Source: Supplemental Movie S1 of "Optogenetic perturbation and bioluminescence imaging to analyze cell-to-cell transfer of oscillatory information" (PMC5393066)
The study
The authors combine a blue-light-switchable gene expression system with single-cell bioluminescence imaging in cultured mouse cells (C2C12 myoblast derivatives in the main experiments), to control gene expression over time and study how cells respond to such inputs, including through Notch signalling.

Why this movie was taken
It is a test of the optogenetic tool itself. Photosensitive reporter cells carry hGAVPO, a light-activated transcription factor that in blue light pairs up, binds UAS sequences and switches on the gene downstream; in the dark it falls apart again. Here that gene is a short-lived luciferase (ubiquitin-NLS-luciferase) with the Hes1 3′ UTR, so brightness (greyscale) reports luciferase activity in each cell. Blue light is given every 3.0 h, in 2-min pulses according to the methods. One panel, cooled CCD camera. A blue rectangle at upper right marks illumination; the white clock gives hours from the start of illumination, −1.2 to 12.5 h, about 5 min per frame (inferred from the clock). No scale bar; the exact line is not stated for this movie.

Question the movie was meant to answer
How does reporter signal in individual cells behave over time, before and during repeated blue-light pulses?

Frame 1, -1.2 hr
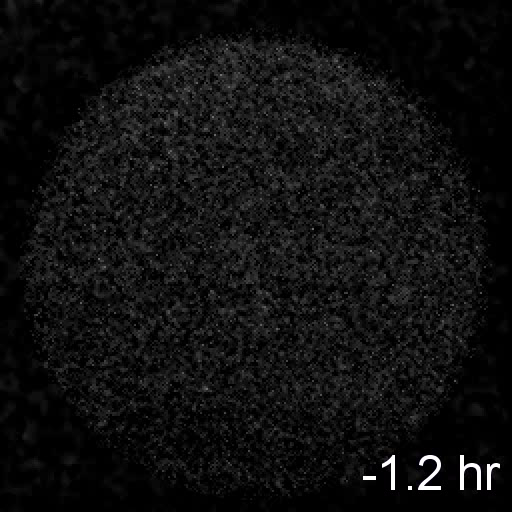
These mouse cells, probably C2C12 derivatives, carry a light-driven switch and a reporter built to forget quickly. The switch, hGAVPO, joins a Gal4 DNA-binding domain to the fungal photoreceptor Vivid and a p65 activation domain. Blue light makes Vivid's flavin bond to a cysteine, and the proteins pair, bind UAS sites and recruit the transcription machinery; in darkness the bond reverts and the pairs separate. The UAS gene encodes luciferase, which emits light by oxidising luciferin with ATP and oxygen. Ubiquitin sends that enzyme to the proteasome, the NLS directs it to the nucleus, and the Hes1 3′ UTR should keep its mRNA short-lived, so brightness should follow recent transcription rather than accumulated protein. Pulses every 3 h will test whether single cells switch on, decay and switch on again, and how alike they are.

At −1.2 h the cells are in the dark state: hGAVPO should be mostly monomeric and the UAS promoter nearly silent. No cell stands out clearly from the faint speckle, which is largely camera noise and background, so any leaky expression lies near or below detection. Because silent cells are invisible here, their number and positions cannot yet be judged.

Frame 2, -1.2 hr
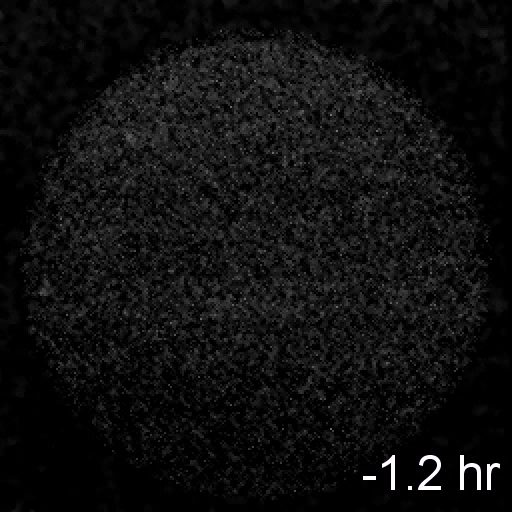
The cells stay in the dark state, with no detectable switch-on over these roughly 5 minutes. The faint speckle rearranges almost completely between frames, so most of it is noise rather than transcription bursts. The one possible exception is a faint, nucleus-sized patch toward the edge of the field, which stands out from the speckle a little more than before; it could be a single leaky cell, but one frame cannot show that.

Imaging itself should not disturb this state: luciferase makes its own light from luciferin, so the camera needs no excitation beam, whereas the blue light used to excite GFP would also activate Vivid. Because the reporter is built to be degraded quickly, the low signal probably means little luciferase is being made now, though leak below the camera's limit is possible. Darkness alone cannot prove that the promoter is off, since cells lacking the reporter or short of luciferin would look the same; a response to the first pulse would settle that.

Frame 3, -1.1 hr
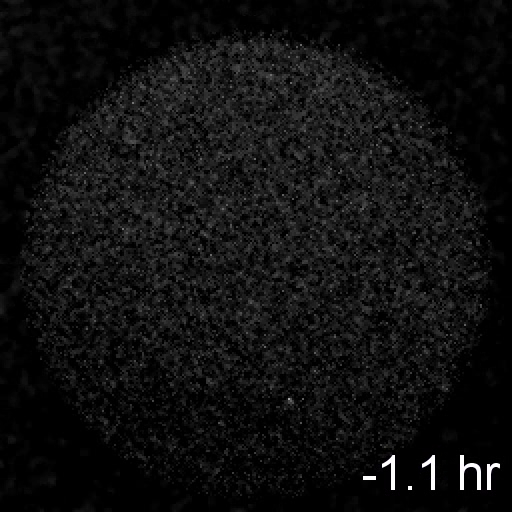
The cells remain in the dark state, and the population shows no switch-on, as expected while most hGAVPO should be unpaired. The faint patch toward the edge of the field, however, keeps its place from the previous frame. It may be a single cell leaking a little luciferase, since hGAVPO is known to drive some transcription in darkness in other cells (PMC10721950). Two frames cannot rule out chance noise. If it is a cell, occasional hGAVPO pairing in the dark or many reporter copies could explain it, and ongoing synthesis would have to replace the enzyme as it is destroyed.

The sharper point that appears in another part of the field is not good evidence of induction. It was absent about 5 minutes earlier and spans only a few pixels, whereas new luciferase must be transcribed, exported as mRNA, translated and folded before it glows. A cosmic-ray hit on the camera is more likely, and would vanish in the next frame.

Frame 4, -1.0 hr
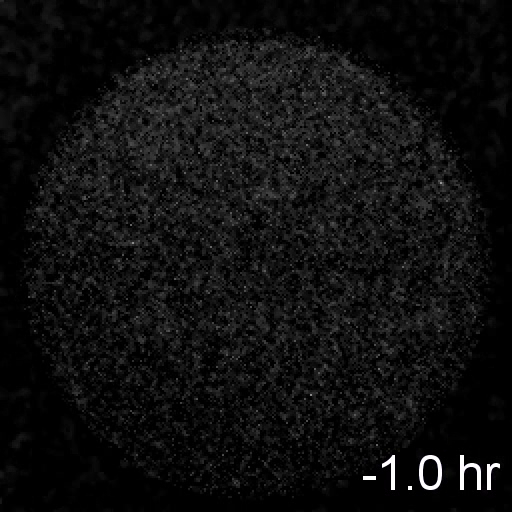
The cells remain in the dark state with no detectable switch-on, and the sharp point from the previous frame has gone, which supports a camera hit rather than a nucleus full of luciferase. Even a ubiquitin-tagged luciferase disappears only as fast as the proteasome can destroy it. In related short-lived reporters the half-life is roughly ten minutes or more, so a real signal should have kept most of its brightness over 5 minutes instead of dropping into the speckle.

The faint patch I suggested might be a leaky cell does not stand out at its old place in this frame. At so few photons per exposure, a weakly leaking cell would drop in and out of the speckle, so a single miss neither proves nor excludes it. Any luciferase made by occasional dark pairing of hGAVPO is at most near the camera's limit in one exposure. That leaves a low baseline against which a response to the first pulse can be judged.

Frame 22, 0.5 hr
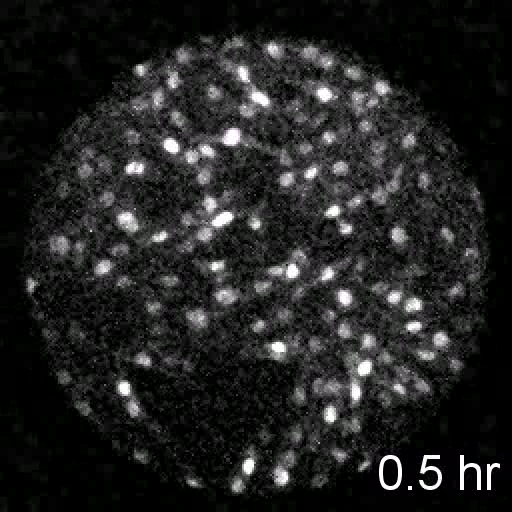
The first blue-light pulse has switched the cells on nearly together. The population stayed dark until the pulse at 0 h, showed only faint patches by about 0.2 h, and by 0.5 h roughly a hundred cells glow clearly. That lag fits the steps between paired hGAVPO and light output: UAS binding, transcription, mRNA export, translation and folding. The steep rise that follows probably comes from accumulating mRNA, with luciferase made faster than the proteasome destroys it. A 2-min pulse can do this because Vivid's light state reverts slowly, so the promoter probably remains active after the light goes off.

The darkness before the pulse was not quite absolute. Taken over the whole dark hour, at least three faint spots hold their places more firmly than chance allows, including the patch suspected earlier, so a few cells probably leak. That fits the dark activity known for hGAVPO in other cells (PMC10721950).

Most induced signals are compact and oval, as the NLS predicts for nuclei. The response also settles my earlier doubt: these cells had reporter and luciferin all along, so their darkness was low expression. Their brightness varies widely, perhaps through differences in hGAVPO level, reporter copy number or transcriptional bursting. Dark gaps could be cell-free or hold non-responders.

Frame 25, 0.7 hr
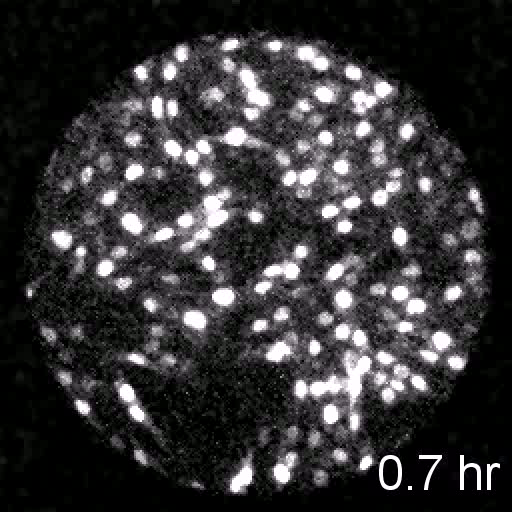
The cells are still making luciferase faster than the proteasome removes it, more than half an hour after a brief pulse. Light is off in this interval, yet nearly every signal grows stronger, so the reporter mRNA is still being translated, and slowly reverting hGAVPO pairs are probably still adding to it.

The cells differ in pace as well as brightness: of several similarly dim nuclei at 0.5 h, some are now at the display ceiling while others have barely risen. Later promoter activation or a lower transcription rate could each explain that lag. Because the brightest nuclei saturate the display, their apparent evenness hides real differences, and a slowing of their rise would not be seen.

A few strong cells now also glow along thin processes, fitting the spindle shape of myoblasts. Luciferase is made in the cytoplasm, so this is probably enzyme not yet imported, meaning the NLS concentrates it in the nucleus without confining it there.

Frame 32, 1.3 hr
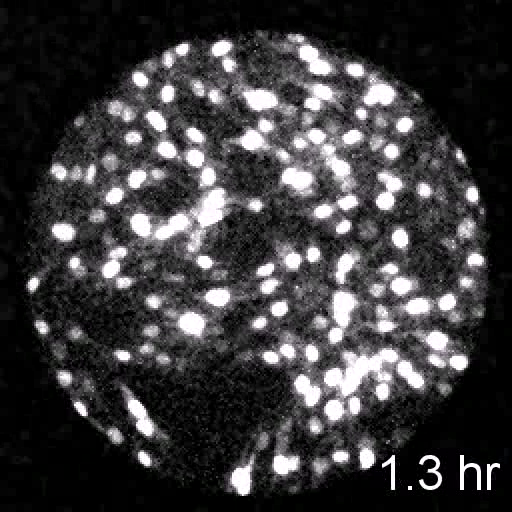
The cells appear to be reaching the top of their first response: luciferase synthesis and proteasomal removal are coming into rough balance. The steep rise slows, signal gains only modestly to about 1.1-1.2 h, and by 1.3 h some isolated nuclei look slightly smaller and softer, a hint of decline. Light has been off for about an hour, so hGAVPO pairs have probably partly reverted and no longer fully replenish an mRNA that the Hes1 3′ UTR should make short-lived. Display saturation hides the turning point in the brightest cells, so the peak is uncertain.

More glow fills the spaces around strong nuclei in crowded areas, probably cytoplasmic luciferase plus scattered light.

The cells are also migrating independently: a paired spindle near the cell-free gap slides along its long axis, and its visible process now trails where one previously extended ahead, while some nuclei elsewhere barely move. Following one cell's response therefore requires tracking it, because neighbours converge and their signals merge.

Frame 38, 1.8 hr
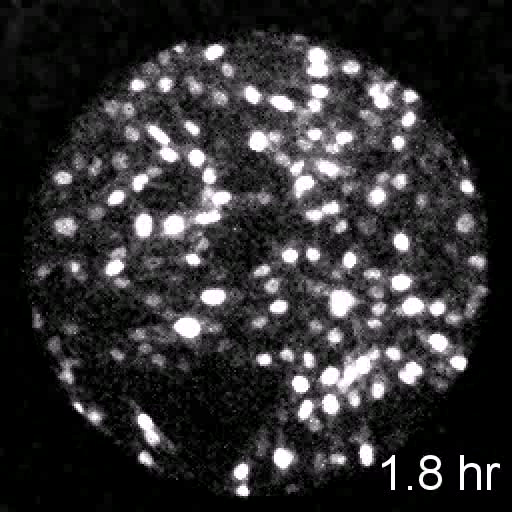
The cells have passed the peak of their first response: proteasomal removal of luciferase now outpaces synthesis. The hint of decline at 1.3 h is confirmed, as signal falls progressively through 1.8 h, with no new pulse, in most cells that are not saturated. Several isolated nuclei that were at the display ceiling are now grey, while the strongest stay saturated, so any loss in them is hidden. hGAVPO pairs have probably been separating and the reporter mRNA decaying, leaving too little translation to replace the enzyme. Luciferin depletion could also dim every cell, but recovery after the 3 h pulse would argue against it.

The glow along processes and between crowded nuclei fades while many nuclei remain bright. That fits a falling supply of newly made cytoplasmic luciferase, though weaker light scattered from nuclei would look similar. Some merged patches now resolve into separate nuclei, through dimming and cell movement; this alone is not evidence of division.

One bright nucleus behaves differently. At 1.4-1.5 h its light spreads into a broader, softer glow, and by 1.7 h it is compact again. Nuclear envelope breakdown, freeing luciferase into the cytoplasm, could do this, though the nucleus may simply have flattened or gone out of focus.

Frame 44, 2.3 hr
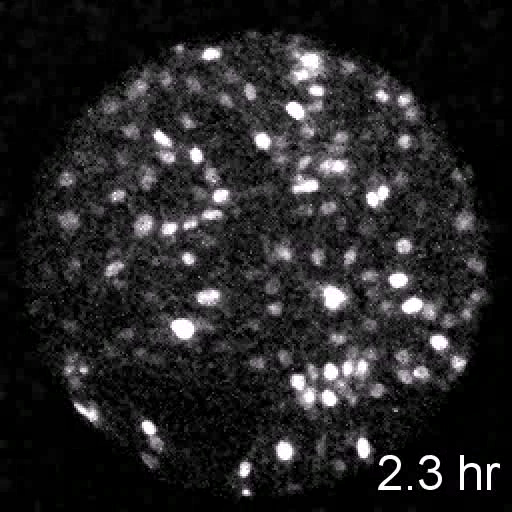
The cells are well into the falling phase, with luciferase destroyed faster than it is replaced, and no pulse has come since 0 h. Signal drops steadily rather than in one step, with the field losing half its induced light in roughly 40 minutes: a row of three nuclei that were saturated at 1.8 h is greying by 2.3 h, and many weaker cells approach background. If each enzyme lasts only tens of minutes, as in related reporters, this gradual loss suggests some mRNA is still being translated, so fading promoter activity and mRNA decay probably set the pace. Normal Vivid needs about 5 h to complete its photocycle (PMC4433212), so the altered Vivid in hGAVPO probably shuts off faster here.

Cells do not forget in step. One large, saturated nucleus turns mottled and grey while others stay at the display ceiling, which may mean a higher starting level or slower shutoff.

The nucleus that briefly softened and then rounded up now lengthens and resolves into two adjacent bright nuclei by about 2.1 h, while its two dimmer neighbours stay separate. Division is therefore plausible, although no chromosomes are seen and overlap remains possible. A second, spindle-shaped signal also spreads into a diffuse glow near 2.0 h and is elongated by 2.3 h, which may be the same sequence.

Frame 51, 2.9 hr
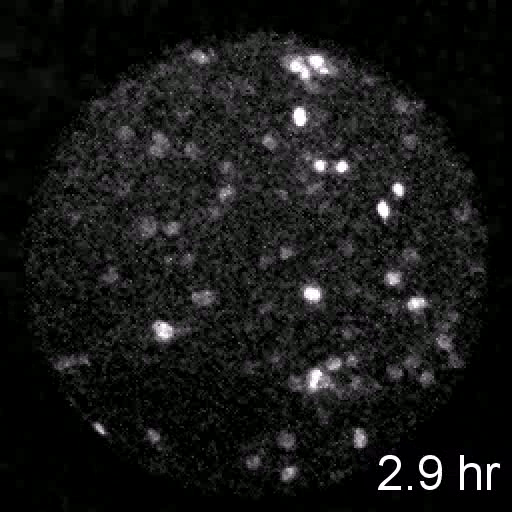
The cells are nearing the end of their first response, with luciferase still being destroyed faster than it is replaced. Signal falls steadily, now halving in about 30 minutes, and by 2.9 h most nuclei are faint or lost in the background, though no second pulse is visible yet. The large, bright nucleus trailing a faint process finally drops from the display ceiling, so loss hidden by saturation is now showing. Late fading therefore partly reflects a higher starting level, but slower shutoff remains possible. Residual luciferase means the next pulse will not find every cell equally reset.

A few cells resist the decline. The two adjacent nuclei noted earlier stay bright while moving farther apart, and the second signal, diffuse near 2.0 h and elongated at 2.3 h, resolves into two compact, similarly bright nuclei. Matched brightness would suit sister cells sharing inherited luciferase and mRNA, and a diffuse stage before the split fits mitosis in both, but chromosomes are not seen. In the crowded group, by contrast, several distinct nuclei dim and shift until one merged bright patch dominates, probably through overlap.

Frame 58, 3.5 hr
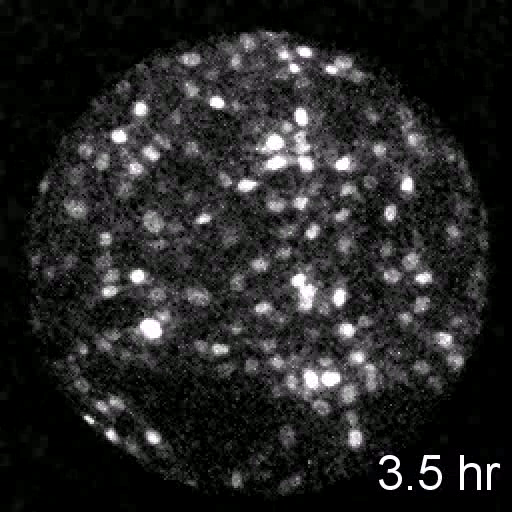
The second pulse, at 3.0 h, has switched the cells on again, so light can restart the promoter after the first response has largely decayed. Signal keeps falling until about 3.2 h, because proteasomes go on removing old luciferase while newly paired hGAVPO drives transcription and the mRNA is exported and translated. Many nuclei emerge from background at 3.3 h and brighten steeply to 3.5 h, a lag close to that of the first pulse. This recovery without any evident new supply of luciferin makes depletion an unlikely cause of the earlier fall.

Cells again differ: the large nucleus that had just left the display ceiling returns to it early, perhaps helped by residual enzyme, while others are only faintly visible. In one of the separating pairs, one nucleus dims and then rebrightens, while its partner has weakened by 3.5 h. If they are sisters, inheriting similar contents did not guarantee matched responses. The large dark gap stays mostly dark, so it is either cell-free or holds repeated non-responders.

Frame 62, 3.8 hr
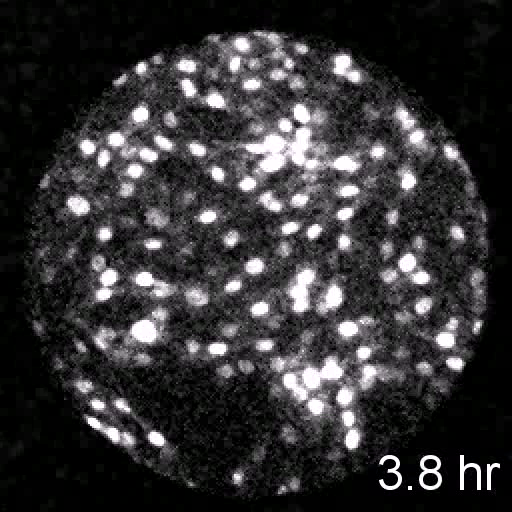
The cells are in the steep part of their second response, with luciferase synthesis well ahead of removal 0.8 h after the 3.0 h pulse. Most nuclei that were grey at 3.5 h are near the display ceiling by 3.8 h, similar timing to the first response. Repeated activation therefore has not exhausted the switch, but the cells are already a little dimmer than at the same delay after the first pulse, with less of the field at the display ceiling despite leftover enzyme.

A few cells break step. One large, pale nucleus, already visible at 3.5 h, stays grey while fainter neighbours overtake it; weak hGAVPO activity or low reporter output could explain this, as could luciferase spread through a larger nucleus. On the opposite side of the field, the weaker member of the separating pair dims steadily as those around it, including its apparent sister, brighten. It is probably clearing old luciferase without renewed synthesis, although a focus change is possible.

A process again lights up beside the crowded cluster, as expected when new luciferase is made in the cytoplasm faster than it is imported.

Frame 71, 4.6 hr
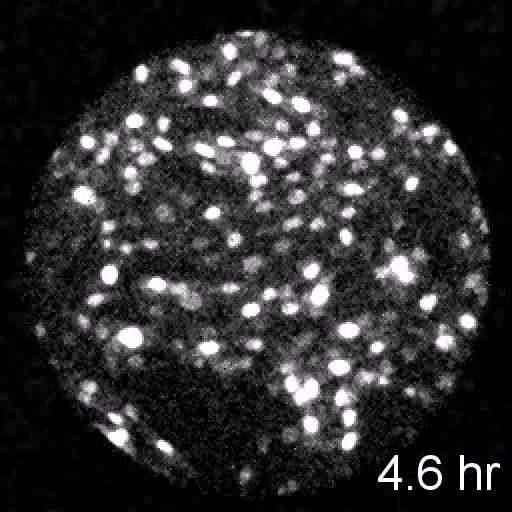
The cells pass the peak of their second response and start clearing luciferase faster than they replace it. Signal gains a little until about 4.1-4.2 h, then many smaller nuclei shrink and grey by 4.6 h with no new pulse. That turnover, about 1.1-1.2 h after light, resembles the first, so hGAVPO reversion and mRNA decay probably follow a similar course each time. The peak itself is lower: about 63% of nuclei are near the display ceiling, against about 76% after the first pulse, although as many nuclei respond. Less active hGAVPO, weaker transcription or less luciferin per cell could each cause this.

Timing still differs between cells. Of two nearby nuclei in the central field, one is bright at 3.8 h and clearly grey by 4.6 h, while the other brightens to about 4.2-4.4 h and then outshines it. Opposite trends argue against a shared cause for this difference; different promoter shutoff or mRNA lifetimes could explain it. Large, pale nuclei stay grey throughout, suggesting a weak or diluted response rather than a merely late one.

The crowded cluster loosens into separate nuclei as cells move and dim, while elsewhere neighbours converge into a merged patch.

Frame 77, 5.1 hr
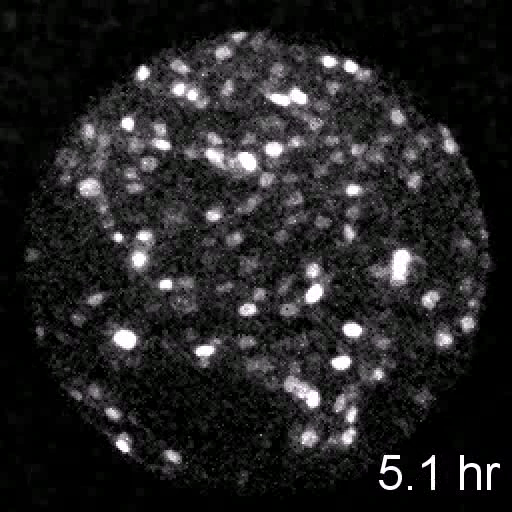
The cells are well into clearing their second response, with proteasomal removal of luciferase outpacing synthesis and no new pulse given. Signal falls gradually from 4.6 h, and by 5.1 h many nuclei are pale. This matches the first response at a similar delay, so slow shutoff of hGAVPO and decay of the reporter mRNA again probably set the pace. A minority of nuclei remain saturated, so any loss there is hidden, and these cells will probably carry luciferase into the next pulse.

One bright nucleus lengthens, then resolves into two compact, similarly bright nuclei by 5.1 h, while a separate dimmer neighbour drifts in beside them. Division is plausible, but an overlapped cell emerging would look alike.

Another cell migrates: its signal stretches toward its direction of travel around 4.7-4.8 h, moves about two nuclear widths, then rounds up again, as expected when a nucleus is pulled along a crawling myoblast. At 4.8 h it also turns mottled and loses much of its saturated core, so stretching may not be the whole story; a nucleus entering division could look similar.

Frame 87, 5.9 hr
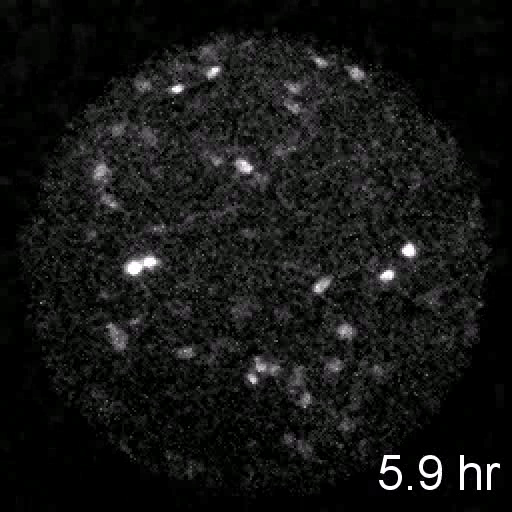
The cells finish clearing their second response: with no new pulse, proteasomes remove luciferase faster than the dwindling mRNA replaces it, and by 5.9 h most nuclei have sunk into background. The first response had reached a similar low at the same delay, so most cells show no obvious build-up from pulse to pulse. A large nucleus saturated until about 5.3 h then greys quickly, so its earlier persistence partly reflected a high level hidden by the display ceiling.

Many of the brightest survivors are now pairs, but they need not share an origin. One strong signal resolves into two similarly bright nuclei around 5.4-5.5 h; two neighbours had already converged at that spot by 4.6 h, so they may simply be parting again. The other is the cell that migrated and turned mottled near 4.8 h. It lengthens and resolves clearly by 5.9 h, while a dim neighbour beside it stays separate and fades, so that neighbour is not the new partner and division is the better reading. The pair noted at 5.1 h also moves apart. Cells near division might keep more signal through doubled gene copies, slower luciferase turnover or rounding that concentrates light, but overlapping bright cells remain possible.

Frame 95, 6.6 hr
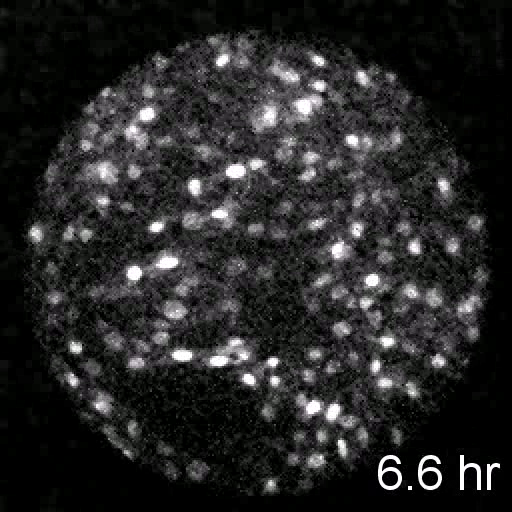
The third pulse, at 6.0 h, switches the cells on again, so the promoter stays responsive through at least three rounds. Proteasomal clearance still dominates until about 6.2 h, many nuclei emerge faintly at 6.3 h, and luciferase then rises steeply through 6.5-6.6 h. This repeats the earlier lag, as expected if each pulse must pair hGAVPO afresh and build new mRNA and enzyme. Areas that looked nearly empty at 5.9 h fill with distinct nuclei, so those cells were below detection rather than lost.

Both members of a bright, separating pair dim until about 6.3 h and then rebrighten together while neighbours are already emerging. Old luciferase was therefore probably still masking new synthesis in them. Their matched recovery suits sister cells sharing hGAVPO and reporter content, unlike the earlier mismatched pair, but does not prove division.

The large dark gap stays silent for a third time while bright nuclei line its edge, making a cell-free area more likely than a patch of non-responders.

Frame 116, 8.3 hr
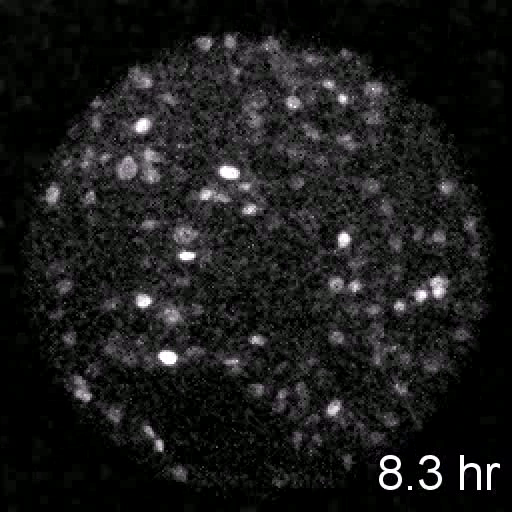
The cells complete the rise of their third response and then clear it, with luciferase removal overtaking synthesis just after 7.1-7.2 h, some 1.1-1.2 h after the pulse. By 8.3 h most nuclei are grey or near background with no new pulse. Three similar turnovers suggest that hGAVPO reversion and mRNA decay set a reproducible clock. The height of the response is not reproduced: only about 54% of nuclei come near the display ceiling, fewer than after either earlier pulse, while the number of responding nuclei has not fallen. Each cell is therefore making less light, and the movie does not say whether hGAVPO, transcription or luciferin is responsible.

One large nucleus, grey at 6.6 h, saturates over most of its area by about 7.0 h and is pale again by 8.1 h, so my suggestion that large, pale nuclei respond weakly does not hold for every such cell. As large nuclei brighten and fade they look mottled, perhaps because nucleoli exclude luciferase, though noise could do this. Several compact nuclei stay saturated, probably because their enzyme is more concentrated or lost more slowly.

Two bright neighbouring nuclei move apart yet both stay bright. One shows a glowing process at 7.2-7.4 h that is gone by 7.7 h, as expected when fresh cytoplasmic luciferase runs low.

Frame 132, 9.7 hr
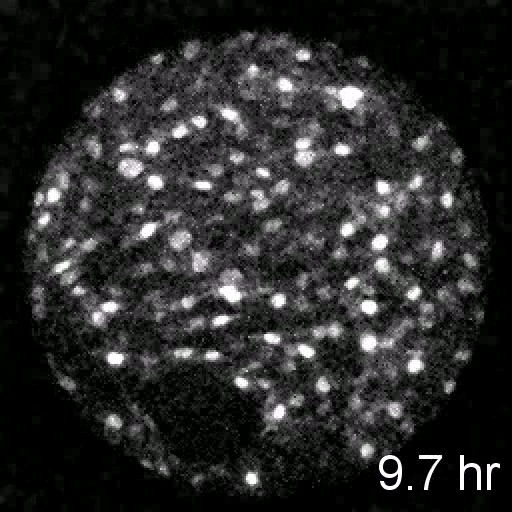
The cells finish clearing their third response and then answer the fourth pulse, at 9.0 h, so the switch still works after four rounds. Old luciferase keeps fading in the brightest survivors until about 9.2 h, many nuclei emerge at 9.3-9.4 h, and luciferase then rises steeply to 9.7 h. The lag has not visibly lengthened, so hGAVPO pairing and the steps to new enzyme start as promptly as before. The rise is less strong, however: 0.7 h after light, less of the field reaches the display ceiling than after any earlier pulse, about 2% against nearly 5% after the first.

The compact nuclei that were saturated at 8.3 h also fade steadily to grey by about 9.0 h. Their persistence was therefore at least partly a high level hidden by the display ceiling, not a promoter stuck on. This reset looks deeper than before the second and third pulses, when bright pairs survived, so the uneven brightness at 9.7 h probably comes mostly from differences in new synthesis rather than leftover enzyme. Less leftover enzyme also explains part of the lower level.

One crowded site leads the rise, growing from faint neighbouring signals into a saturated patch, probably overlapping early responders. Two large nuclei still lag, greyer than compact neighbours, as dilution would predict. The dark gap stays silent a fourth time.

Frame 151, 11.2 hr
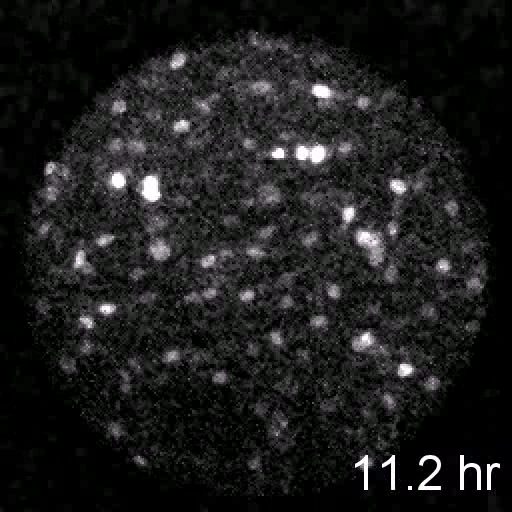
The cells pass the peak of their fourth response at about 10.1 h, 1.1 h after the pulse, and then proteasomal removal of luciferase outpaces synthesis. By 11.2 h most nuclei are grey or near background, so the same slow shutoff still appears to set the timing. The peak is the lowest so far, with about 43% of nuclei near the display ceiling against 76% after the first pulse, although slightly more nuclei respond. The dark gap is also about a fifth smaller than at first, with responding nuclei around a tighter edge, so neighbours are probably crawling in.

This interval gives the best evidence yet that the bright survivors include dividing cells. One large, pale nucleus brightens to the display ceiling by 9.9 h and becomes a broad, diffuse glow at 10.2 h. Compact, bright signal returns there by 10.4 h, and by 11.2 h it and its neighbour form one round nucleus and one two-lobed signal that is still separating. That fits nuclear envelope breakdown releasing luciferase into the cytoplasm, then daughter nuclei importing it again. A second large nucleus in the upper central field follows a similar course, and two signals become three. Chromosomes are not seen, so overlap remains possible. Large, pale nuclei may therefore sometimes be cells preparing to divide, probably not weak responders.

